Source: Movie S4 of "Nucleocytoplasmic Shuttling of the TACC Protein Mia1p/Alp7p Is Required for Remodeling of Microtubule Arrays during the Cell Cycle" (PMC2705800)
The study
The authors ask how the location of Mia1p, a microtubule-associated protein that works with the TOG protein Alp14p, is controlled between nucleus and cytoplasm in Schizosaccharomyces pombe, and what this means for microtubules through the cell cycle. Fission yeast mitosis is closed: the nuclear envelope stays intact and the spindle forms inside the nucleus.

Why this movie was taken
It is one of two movies (S3 and S4) of live mitotic mia1-MutNES4 cells. In this mutant, four leucine/isoleucine residues in a predicted nuclear export sequence at the C-terminus of Mia1p are changed to alanine, at the gene's own locus. Microtubules are marked with Atb2p-GFP (alpha-tubulin), shown in grey. Single panel; parts of neighbouring cells are visible at the edges. Each frame is a maximum projection of 7 confocal planes 0.6 µm apart, taken every 30 s; 124 frames, so about 62 min if each frame is one time point. No clock or scale bar is printed.

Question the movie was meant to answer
How do the spindle and other microtubules behave over time in a mitotic cell of this mutant?

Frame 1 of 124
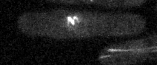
This fission yeast cell is in mitosis, with its microtubules concentrated in one compact assembly. In interphase, Atb2p-GFP would label cytoplasmic bundles running along the cell, as in the neighbour below. At mitotic entry those bundles normally disassemble, and the spindle pole bodies in the nuclear envelope nucleate microtubules inside the intact nucleus, forming a short, straight bipolar bar. Because tubulin, Mia1p and Alp14p must work inside that closed compartment, nuclear transport can control where microtubules grow. Mia1p–Alp14p is known to support both spindle assembly and interphase arrays. Changing the predicted export sequence should, if it works as an NES, slow Mia1p's exit from the nucleus; the movie asks what microtubules then do through and after mitosis.

Here the cytoplasm shows only diffuse tubulin and no clear bundles, so interphase disassembly appears complete. The spindle is about a tenth of the cell's length, consistent with a stage before anaphase elongation, but it is bent and zigzagged: a thick, bright segment joins thinner, dimmer arms. The microtubules are probably poorly bundled or splayed from poles not yet held in line. A tilted spindle with short astral microtubules could look similar in projection, and poles and chromosomes are unlabelled, so bipolarity remains unproven.

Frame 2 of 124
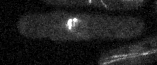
The mitotic microtubules are reorganising within 30 s without lengthening into a spindle bar. The zigzag has become a thick, bright rod lying across the cell's long axis, with a separate bright spot beside it and a thin, faint strand running from the spot. Such rapid rearrangement suggests that the polymer is dynamic and loosely held, with microtubules growing, shrinking and pivoting around their attachment points. The rod and spot may mark two microtubule-nucleating sites, probably the spindle pole bodies, that are not yet joined by a stable antiparallel bundle. A short spindle turning in depth, flattened by the projection, could also give part of this change.

The cytoplasm still has only diffuse tubulin, so the cell keeps its microtubules confined to the nuclear region, as expected in mitosis. The neighbour below has meanwhile rearranged its long interphase bundles, which shows that ordinary cytoplasmic arrays can persist in this strain.

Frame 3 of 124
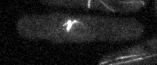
Microtubules are now extending outward from the mitotic assembly, while its dense core keeps roughly the same length. The thick rod has tilted slightly. A short bridge now joins it to the formerly separate spot, a faint curved strand reaches beyond the spot toward the cell middle, and a thin new arm projects from the rod's other side. Growth of about a rod's length or less in 30 s is within reach of ordinary plus-end polymerisation, although pivoting of existing microtubules into view could contribute.

Because the rod persists while the thin arms change, the rod may itself be a short spindle, with the arms as poorly bundled side microtubules; this weakens my reading of rod and spot as two unconnected nucleating sites. The curved strand could be growing along the inside of the nuclear envelope, but without an envelope marker it could equally be an astral microtubule. No anaphase-like elongation has begun.

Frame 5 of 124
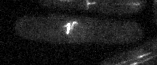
The mitotic microtubules keep a stable core while the bundles beside it turn over and shift. Over this minute the dense rod tilts back and forth but neither lengthens nor dissolves, as expected if antiparallel overlap or crosslinking stabilises it like a short pre-anaphase spindle. The faint strand reaching toward the cell middle is largely lost within the first 30 s, probably by plus-end shrinkage, although moving out of the imaged depth could also hide it.

The side bundle has become a hook: its dim stem now runs beside the rod to about its middle, with a narrow gap between them higher up. It therefore looks like a separate bundle, loosely attached or merely overlapping in projection, rather than a fixed branch from one end. That keeps open a second nucleating site at the hook, and suggests weak lateral bundling. Its bend could reflect confinement by the nuclear envelope, but that is a guess. The opposite arm persists, and anaphase elongation has not started.

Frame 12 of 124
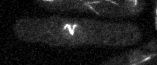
The mitotic microtubules close together and then splay apart without building a longer spindle. Over these 3.5 minutes the opposite arm folds in against the dense rod, which becomes broad and stubby, and then, within the last 30 s, the assembly opens into a V with an outward hook on one limb. The widening probably comes from bundles overlapping or briefly zipping together, though extra polymer or tilt in depth could contribute.

The side bundle, which met the rod near its middle, now converges with it at its lower end. A shared pole or a crosslinked junction could hold the limbs there, so this may be one nucleating focus with splayed microtubules, or a severely bent spindle; without a pole marker I cannot choose. This weakens my earlier reading of the rod as a stable, self-contained short spindle.

Tubulin elsewhere remains diffuse, so the cell still looks mitotic. The lack of anaphase elongation is not yet proof of delay, because a normal pre-anaphase phase lasts several minutes.

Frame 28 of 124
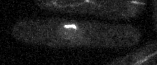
The mitotic microtubules have gathered into one compact bar that holds together but does not elongate. The V narrows and then, within about a minute roughly 2 minutes into this 8-minute interval, gives way to a thick bar along the cell's long axis. The bar is only slightly longer than one limb of the V, so the limbs more likely zipped together, or partly depolymerised, than swung open into a line. This fits a short bipolar spindle at last bundled, but a monopolar bundle remains possible without pole markers.

The bar lies at one side of a faint haze, probably nucleoplasmic tubulin, so it seems to run along the nuclear envelope rather than across the nucleus. One end sprouts a faint tail, then a blunt spur, then a bend, suggesting microtubules there are still incompletely bundled.

After about 13.5 minutes without anaphase elongation, pre-anaphase delay looks more plausible, possibly from weak kinetochore attachment and a checkpoint, though mitotic entry was not recorded.

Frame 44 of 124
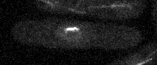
The spindle microtubules still cannot hold one straight bar: they buckle, come apart and realign over these 8 minutes. The bar first folds at a hinge, then shortens into a stubby rod with a thin tail and reopens as a V. For about a minute, up to frame 39, a short dark gap separates a thick rod from a smaller, fainter fragment. Only 30 s later one continuous bar has re-formed, with a bright bead at one end that may be a pole. The compact bar was thus a temporary state.

Repeated failure near the middle suggests two microtubule arrays joined by a weak antiparallel overlap, which favours two poles over a single focus. The gap is only a few tenths of a micrometre if the cell is about 14 µm long, so plus-end growth could bridge it in 30 s; equally, a link too thin to see may have held the pieces, or tilt in depth could mimic the gap.

The bar stays at the edge of the nuclear haze and is little longer than before. At 21.5 minutes without anaphase, delay is now likely, probably because unstable microtubules cannot keep kinetochores attached and the checkpoint stays active, though neither is labelled.

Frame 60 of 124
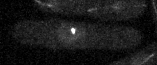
The spindle comes apart near its middle and then collapses, losing both pole-to-pole length and microtubule polymer instead of moving toward anaphase. Within about 2.5 minutes the bar separates into a rod and a rounded bead with a dark gap between them. A minute later the two pieces lie offset side by side, and by 4 minutes they merge into one short mass. This parts again into bead and rod with a tail at 5 minutes, closes once more, and from about 6.5 minutes stays a compact clump under 1 µm long, assuming a 14 µm cell.

Two pieces that part, overlap and rejoin strengthen the case for two arrays with weak overlap. Probably the overlap fails, outward sliding by kinesin-5 has nothing to push on, and microtubule shrinkage or minus-end-directed kinesin-14 brings the poles together. Total tubulin in the assembly falls by roughly a third over the interval, so microtubules are being lost and not merely folded or turned end-on. Similar spindle 'breathing' and collapse occurs when the TOG proteins Alp14 and Dis1 are both impaired, but not in wild type (PMC6834199), so too little microtubule growth is a plausible cause here.

The cytoplasm still lacks bundles, while the neighbours' interphase arrays keep remodelling. After 29.5 minutes, the cell therefore still looks held in mitosis, consistent with an active checkpoint.

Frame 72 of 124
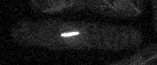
The cell has rebuilt its collapsed microtubule clump into a straight spindle, which is now lengthening. For about 4 minutes the clump stays short, swinging through different angles and shifting from the edge of the nuclear haze toward its middle, but it is already gaining tubulin. Then, within a minute, it becomes a thick bar along the cell's long axis, and over the next minute it grows by another third or so, with both ends moving outward. Its total tubulin roughly doubles over the interval, so recovery rests on net microtubule growth, not just on realigning old polymer.

Lengthening along one axis with both ends moving apart fits antiparallel microtubules growing and sliding, probably driven by kinesin-5 at first, and argues strongly for two poles. It also shows that the collapse I described was reversible. The first jump in length could partly be a tilted spindle swinging flat, but the continued growth is harder to explain that way.

Assuming a cell about 14 µm long, elongation is around 0.6 µm/min. Anaphase may therefore be starting after 35.5 minutes, perhaps once kinetochore attachment satisfied the checkpoint. Still, the bar remains within the nuclear haze, so recovery to a metaphase-like spindle is also possible.

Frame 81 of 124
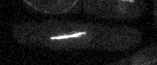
The spindle is now elongating steadily, and the cell has most likely entered anaphase B. Over 4.5 minutes the bar nearly doubles in length, both ends move outward and the bundle thins, without the collapses seen earlier. Its total tubulin still rises, by perhaps a third, so microtubules grow while they slide. The likely sliding motors are kinesin-6 Klp9 and kinesin-5 Cut7, which together drive anaphase B in fission yeast (PMC6517423). The overlap that failed before now bears load.

On the same assumed cell length, the spindle goes from about 2 to about 4 µm, beyond the usual metaphase range, which weakens the metaphase-like recovery I left open. It passes through metaphase lengths without the pause that normally precedes anaphase B (PMC6391065). The chromosomes may have attached during the long unstable phase, or the checkpoint may have let the cell through regardless; neither is labelled. The rate is nearer 0.4 µm/min, slower than the previous minute and about half the 0.75 µm/min reported for wild type (PMC6517423).

The spindle swings to the opposite tilt and back while lengthening, and finally bends slightly toward one end. No clear astral microtubules anchor its poles, and the bend may be mild buckling against the envelope. Chromosome separation remains unseen.

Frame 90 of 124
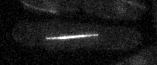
The spindle keeps elongating under load, now straight and without collapse, which strengthens the anaphase B reading. On the same assumed cell length it grows from about 3.9 to 5.7 µm in 4.5 minutes, again near 0.4 µm/min, so once a bipolar overlap formed, sliding became steady but still seems slower than typical wild-type anaphase B.

Tubulin stays densest in the central stretch while both outer parts become thin and dim. That is the pattern expected when antiparallel microtubules overlap in a midzone and fewer microtubules connect it to each pole. Growth at midzone plus ends probably keeps pace with sliding, preserving the overlap.

The pole nearer the cell middle moves roughly three times as far as the other, so the off-centre spindle shifts toward the cell centre; unequal drag or confinement could explain this. The end bend disappears within the first minute, suggesting only mild, reversible buckling. Clear astral microtubules and interphase bundles remain absent at 44.5 minutes, so mitotic exit is not yet evident.

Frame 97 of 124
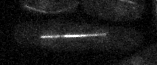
The spindle continues anaphase B at an unchanged pace, and its microtubules are now sorting into a compact midzone and two thin arms. On the same assumed cell length, it grows from about 5.7 to 7.1 µm in 3.5 minutes, still near 0.4 µm/min. Both poles now advance more equally, which weakens my idea of a lasting bias in drag or confinement.

The densest tubulin shrinks to roughly the central third, with sharper edges. Antiparallel overlap is therefore probably shortening as sliding outpaces plus-end growth, rather than being fully preserved as I suggested. Crosslinkers such as Ase1 normally concentrate in this zone, though they are unlabelled here.

In the last minute one arm dims just beside the midzone, probably because few microtubules remain there, but elongation continues and the spindle stays straight, so any thinning has not cost it its mechanical link. No clear astral or interphase arrays appear at 48 minutes.

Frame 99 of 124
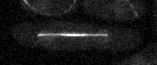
The spindle continues anaphase B with its midzone and both arms intact. The dim break beside the midzone fills in within 30 s and does not return, so my reading of a lasting thinning there was probably too strong: a microtubule end briefly missing from that stretch, or plain signal noise, fits better.

On the same assumed cell length, the spindle grows from about 7.1 to 7.5 µm in this minute, at its earlier pace. The dense midzone holds its length, so plus-end growth may be keeping up with sliding for now. The pole farther from the cell middle moves more this time, so neither pole leads consistently.

Faint haze lies near both poles, more clearly at one, and may be tubulin in two separating nuclear lobes, though no envelope marker confirms this. A very faint spur beside the other pole could be a first astral microtubule, but it is barely above background. No cytoplasmic array has formed at 49 minutes.

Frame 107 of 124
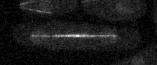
The spindle continues anaphase B at the same steady pace, with its microtubules spread into an ever thinner bundle. On the same assumed cell length, it grows from about 7.5 to 9.1 µm in 4 minutes, still near 0.4 µm/min, and both poles advance by similar amounts. Midway through it bows gently, then is nearly straight again by the end, as expected of a thin bundle pushing against resistance from the envelope or cytoplasm without failing.

The midzone stays the densest part but fades and tapers more gradually into the arms, probably because fewer microtubules remain in the overlap. Total spindle tubulin drops by about a fifth while the neighbouring cells dim only slightly, so photobleaching is at most a small part of this. One arm again shows dim breaks, the clearest about 2 µm from its pole, about where the earlier break lay, which suggests that this stretch holds only a few microtubules whose ends come and go.

Diffuse tubulin now surrounds both poles, strengthening the case for two separating nuclear lobes. A faint hook beside one pole could be an astral microtubule or a lobe's edge. No cytoplasmic or medial array has formed at 53 minutes, so the spindle has not yet begun to disassemble.

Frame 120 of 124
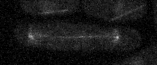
The spindle stops elongating and breaks down, while microtubules build up at its poles, so the cell is probably leaving mitosis. On the same assumed cell length, it grows from about 9.1 to 10 µm in the first 3 minutes, slower than before, and then stalls. Tubulin along it fades, first in the already thin arm and then in the midzone, leaving a faint strand. Plus ends probably shrink as overlap crosslinking and Cdk1-dependent control change; photobleaching alone would not brighten the poles. The poles also draw in slightly, by about 0.4 µm, as expected if outward pushing is lost, though tilt could contribute.

In the last 2 minutes both poles become bright foci with short, fuzzy projections running partly crosswise. These are probably astral microtubules from the cytoplasmic face of the spindle pole bodies, much clearer than the earlier spurs. No medial array is visible at 59.5 minutes. The early delay and collapse therefore did not prevent a long anaphase spindle.

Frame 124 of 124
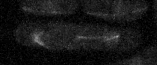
The cell finishes dismantling its spindle unevenly while cytoplasmic-type microtubules spread from both pole regions, which supports mitotic exit. One half-spindle fades first, leaving a straight remnant at the opposite pole. On the same assumed cell length, that remnant shrinks from about 5.7 to 4.7 µm in the last minute, probably by depolymerising from its free end. Its bright tip may be residual overlap. The pole that lost its connection moves inward and sideways, as expected without a pushing spindle.

At that pole region a crosswise array about 2 µm long appears first; 30 s later a straight microtubule about 3 µm long points toward the cell tip, and within another minute it is gone. That fits growth followed by catastrophe, although the crosswise array may simply have swung round. A curved bundle then hugs the diffuse tubulin, probably along the outside of the nuclear envelope; the other pole also gains a short inward bundle.

No clear medial array or septum appears by 61.5 minutes. In this mutant cell, early spindle instability was thus followed by anaphase elongation and renewed microtubule growth, though faithful chromosome segregation remains unproven.

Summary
In fission yeast, spindle microtubules form inside the intact nucleus, so Mia1p–Alp14p can stabilise them only if it is there. This mutant cell starts with cytoplasmic bundles gone and a short, bent microtubule assembly. For about 34 minutes it fails to hold a spindle: bundles splay into a V (5.5 min), zip into a bar (13.5 min), part and rejoin near the middle, and collapse into a clump (from 28 min). Tubulin in the assembly meanwhile falls by more than half, so microtubules are lost, not just misarranged. Checkpoint delay is likely but unlabelled. The clump then regains tubulin and becomes a straight bar, which lengthens from roughly 2 µm at 35.5 minutes to 10 µm by 56 minutes, assuming a 14 µm cell, without pausing at metaphase length. Its dense midzone and thin arms fit antiparallel sliding in anaphase B. Elongation then stalls, the spindle fades, and by 59.5 minutes the poles carry fuzzy, probably cytoplasmic, microtubules. At 61.5 minutes one half-spindle remnant survives while a curved bundle grows at the opposite pole. No septum or clear medial array is visible.

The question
The movie answers partly. In this cell, spindle microtubules polymerise but do not stay in a stable bipolar bar: they bend, splay, separate and collapse (frames 1–12, 28–60). They later recover (frame 72), elongate without collapse (81–107) and disassemble (113–124). Here the defect is strongest before anaphase and is reversible. The companion movie of another mutant cell (S3) also begins with a short, uneven assembly, lengthens slowly to about two fifths of the cell's length, then splits along its middle and collapses within about 3 minutes; it has not completed anaphase after 66 minutes. Instability is therefore shared, but its timing and outcome vary. Cytoplasmic bundles are absent during mitosis and begin returning at the end, while neighbours show remodelling interphase bundles. Two cells, without a wild-type mitotic control, pole or kinetochore markers or a recorded mitotic entry, cannot show how typical this is, whether chromosomes segregate correctly, or whether Mia1p is mislocalised.

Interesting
First, the spindle repeatedly fails near its middle and loses polymer, then regains roughly three times its minimum tubulin and bears load through anaphase. Weak microtubule growth before anaphase may be the cause, since impairing the TOG proteins Alp14 and Dis1 together gives similar collapses (PMC6834199); stronger overlap at anaphase, perhaps through Ase1 or Klp9, may be the cure. I am moderately sure of the failures, less of the cause. Imaging Alp14, Ase1 or Klp9 with a pole marker, and testing a *mad2* deletion for checkpoint delay, would help.

Second, elongation stays near 0.4 µm/min, about half the 0.75 µm/min reported for wild type and close to *klp9* mutants (PMC6517423). The spindle also stops at about 0.73 of the cell's length, against about 0.9 from wild-type averages (PMC6391065), a comparison that does not need the assumed scale. Sliding or midzone growth may be limited. Confidence is low with one cell and different conditions; imaging wild type and mutant together, with photobleached marks on the spindle, would separate sliding from growth.

Third, the final spindle dismantles unevenly: one half disappears while the other shrinks afterwards. The halves may differ in microtubule number or regulation; the half that goes first is the arm that showed dim breaks during elongation. The asymmetry is clear here, but may be chance or depth. Many cells with age-marked poles could show whether the old or new pole predicts which half persists.

